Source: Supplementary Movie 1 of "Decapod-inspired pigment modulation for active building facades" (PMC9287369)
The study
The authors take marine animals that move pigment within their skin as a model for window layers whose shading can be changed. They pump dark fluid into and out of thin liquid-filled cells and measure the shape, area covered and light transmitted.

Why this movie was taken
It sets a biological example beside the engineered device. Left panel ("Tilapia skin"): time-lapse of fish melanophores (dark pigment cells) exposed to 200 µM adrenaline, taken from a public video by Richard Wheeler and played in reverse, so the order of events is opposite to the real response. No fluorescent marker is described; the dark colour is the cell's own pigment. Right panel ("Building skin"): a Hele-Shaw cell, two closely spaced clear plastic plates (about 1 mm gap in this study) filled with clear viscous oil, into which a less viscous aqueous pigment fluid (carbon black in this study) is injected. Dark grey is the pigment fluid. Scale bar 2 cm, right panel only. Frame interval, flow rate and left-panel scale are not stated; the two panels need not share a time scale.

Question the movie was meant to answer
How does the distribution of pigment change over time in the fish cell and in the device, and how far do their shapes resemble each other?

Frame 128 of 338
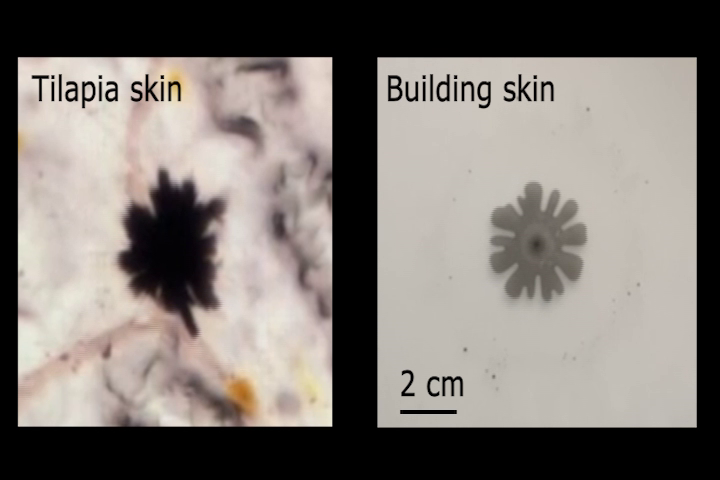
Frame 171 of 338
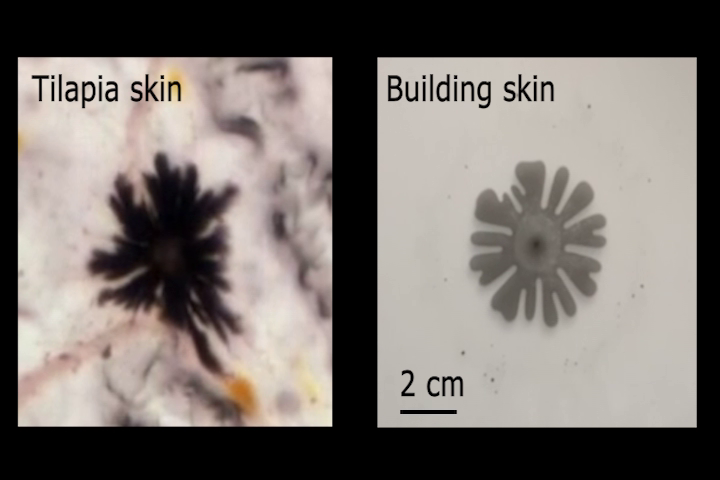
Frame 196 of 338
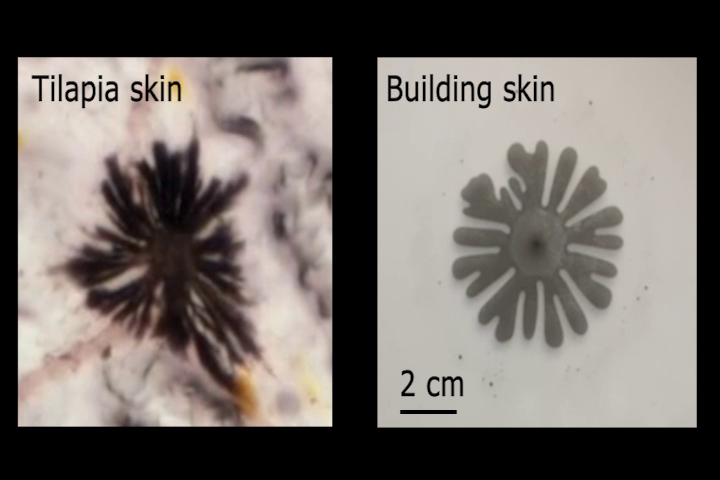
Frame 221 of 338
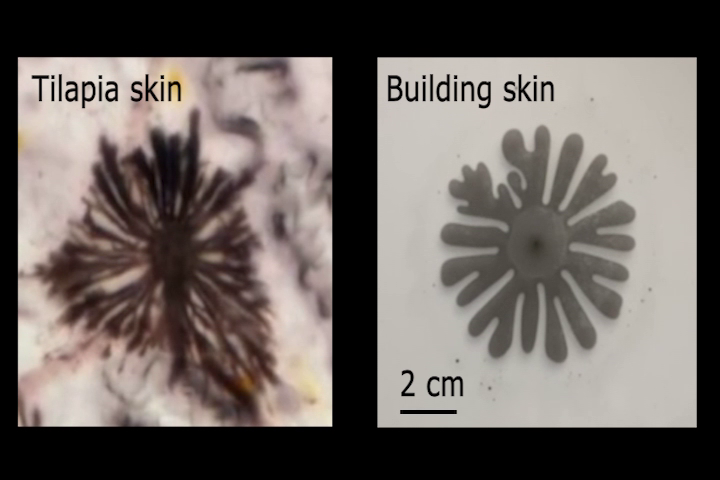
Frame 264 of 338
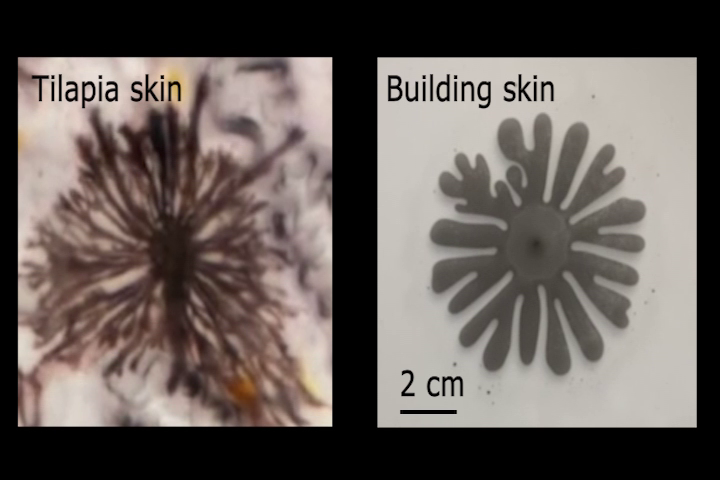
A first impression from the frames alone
Pigment condenses at the outer (trailing) part of an arm before the inner part. Frames: dark clumps cap several upper-left arm tips around 260-270. The left arms are near-black in their outer half but browner near the cell body around 196-212. The lower arm is thicker distally than along its neck around 155-171. Read in real order, the tail of each stream becomes dense first and the dense zone then moves inward. Inference: granules pulled inward at one common speed in an even tube would not pile up at their own tail, so outer melanosomes may start earlier or move faster and run into slower ones ahead, like a traffic shock. Outer arms could lose cAMP first because thin tubes have more membrane per volume. Arm taper or merging of fine terminal branches into one stem could give the same look.

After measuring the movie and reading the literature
Fish pigment retreats as an inward-moving dense band
In one fish pigment cell given adrenaline, pigment pulled in along the arms piles up into a dense band that starts near the outer ends and sweeps inward, so outer pigment must be catching up with inner pigment, though whether it starts earlier or just moves faster is not settled.

Fish melanophores lighten the skin by drawing dark granules along their arms to the cell centre. The left panel shows one such cell under adrenaline, played backwards; frames are in file order and real time runs from 338 down.

What could not be settled comes first. This is one cell, with no second cell in the paper's movies. The data do not decide whether outer pigment starts earlier or only moves faster. Flux at fixed radius gives bounds too wide to tell, and a model in which all pigment starts together, faster further out, fits several sectors moderately. In the top sector, inner pigment rises early and a fixed-edge shift fits better than pigment at rest.

What is seen is clear. I summed optical density across sectors at each radius, so that fine branches merging into stems do not by themselves raise it. In 7 of 7 sectors a dense band forms in the outer part of the arms and travels inward. On the left it peaks at frame 231 at 110 px, 203 at 80 px and 165 at 40 px, rising from 1.3 to 2.9 times the dispersed level between 110 and 50 px, against noise of at most 0.03. Three single arms agree. The lower arm's thick end at 155-171 is not a density peak, and one arm had a dense tip before moving.

In 7 of 7 sectors the band exceeds the highest in-view dispersed level. A common speed and start cannot do that unless denser pigment comes from outside the panel, possible in five sectors. So outer pigment probably gains on inner pigment, which supports the reader's 'start earlier or move faster'. Common speed still fits as well as other simple models in three sectors, although it misses the band height.

For a later inner start: at frame 212 inner pigment is within 10% of its dispersed level in 4 of 7 sectors, simultaneous-start models over-predict it in 7 of 7 and clearly in 4, and the centre does not darken before frame 196. Against: measured mass falls 14% in the right sector, which could hide small excesses.

Cause is untested: inward signal, jamming, cAMP loss in thin arms and outside drug arrival all remain; sectors start at different times.

The source paper does not report it. The nearest opened paper has a mitochondrion whose rear outruns its front. Older literature was largely out of reach. Granule tracking with local drug release would decide.

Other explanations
(a) All start together, outer pigment simply faster (speed rising with distance): about 35%. Separable fits give a best exponent of 1.5 left, 1 top, 0.5 upper-right and right, 2 or more lower-right, with rms 3.1-6.9 except top 14.9; inner mass is over-predicted in 7 of 7 but by little in 3. Not excluded.
(b) One common speed and start, with branch merging or taper giving the look: about 10%. Against: line mass above the highest in-view dispersed value in 7 of 7. For: with a free shift, common speed is the best or near-best member of the fit family in 3 of 7 (upper-left 8.9, lower-left 9.8, right 7.1 against 6.9), although it misses the band height; it is clearly worse in left (8.4 against 5.3), top (25.2 against 14.9) and lower-right (4.9 against 3.1). Denser pigment arriving from outside the panel could help it in 5 sectors.
(c) Steady inward flow with a constant inner profile: about 7%. Against: centre does not darken between 264 and 196. Weakened by OD undercounting.
(d) Adrenaline reaching the surround first: contributor, about 25%. For: onset differs between sectors, top near frame 310, lower-left near 235. Against: all 7 sectors still run outside to in.
(e) Jamming versus inward start signal: same conservation equation, cannot be separated. Edge-speed test: lead faster than trail with predicted 1.74-2.13 and observed 1.37-1.78 in 4 of 7; top predicted 5-6 but observed 2.45; upper-right predicted 1.2-1.3, observed 1.5; right unusable.
(f) Focus, exposure or compression artefact: about 3%.
Explanations can combine.

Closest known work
Nearest opened: PMC6013701 (passages). In Xenopus melanophores a rod-shaped mitochondrion shortens in retrograde runs because its rear tip moves about 30% faster than its leading tip. Same: rear gains on front during inward transport. Different: one organelle, not a stream of melanosomes. Left as new: an inward-moving melanosome density band along whole arms, in one fish cell.
PMC6433852 (passages): zebrafish melanophores with epinephrine, single melanosomes tracked inward, crowding at the start noted; no density profile or outside-in order in passages read.
PMC13465509 (passages): tilapia adcy5 loss keeps pigment aggregated; cAMP link, no time course along arms.
PMC9813866 (passages): carp and koi scale melanophores under adrenaline, area only.
PMC3734035 (passages): tilapia melanophores, light responses.
PMC3431353, PMC3069964: search openings only, not opened.
Two guessed ids were not in the open collection. All 10 searches used; older fish melanophore work is mostly outside this collection and may describe the band.

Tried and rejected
Whole-cell OD conservation: core is black-saturated (17186 at frame 1, 62317 at 338). Fixed-edge static-versus-shift errors: kept only as indicative, edge clipped at r=149; the former 'nine times' lower-left error is withdrawn because a free shift fits the inner part (1.02 predicted, 0.98 observed at 212). Simple static, shift and contraction fits: contraction beats whole-profile static, as static has no moving edge. Edge-speed compression ratio: consistent in direction in 4 of 7, not in the others. Flux bracket: too wide to decide start order. Gamma check uninformative, as gamma cancels; green channel was useful. Lower arm's thick end at 155-171 rejected as density. Some first-crossing onset times near the centre were false (left r=30, frame 333).

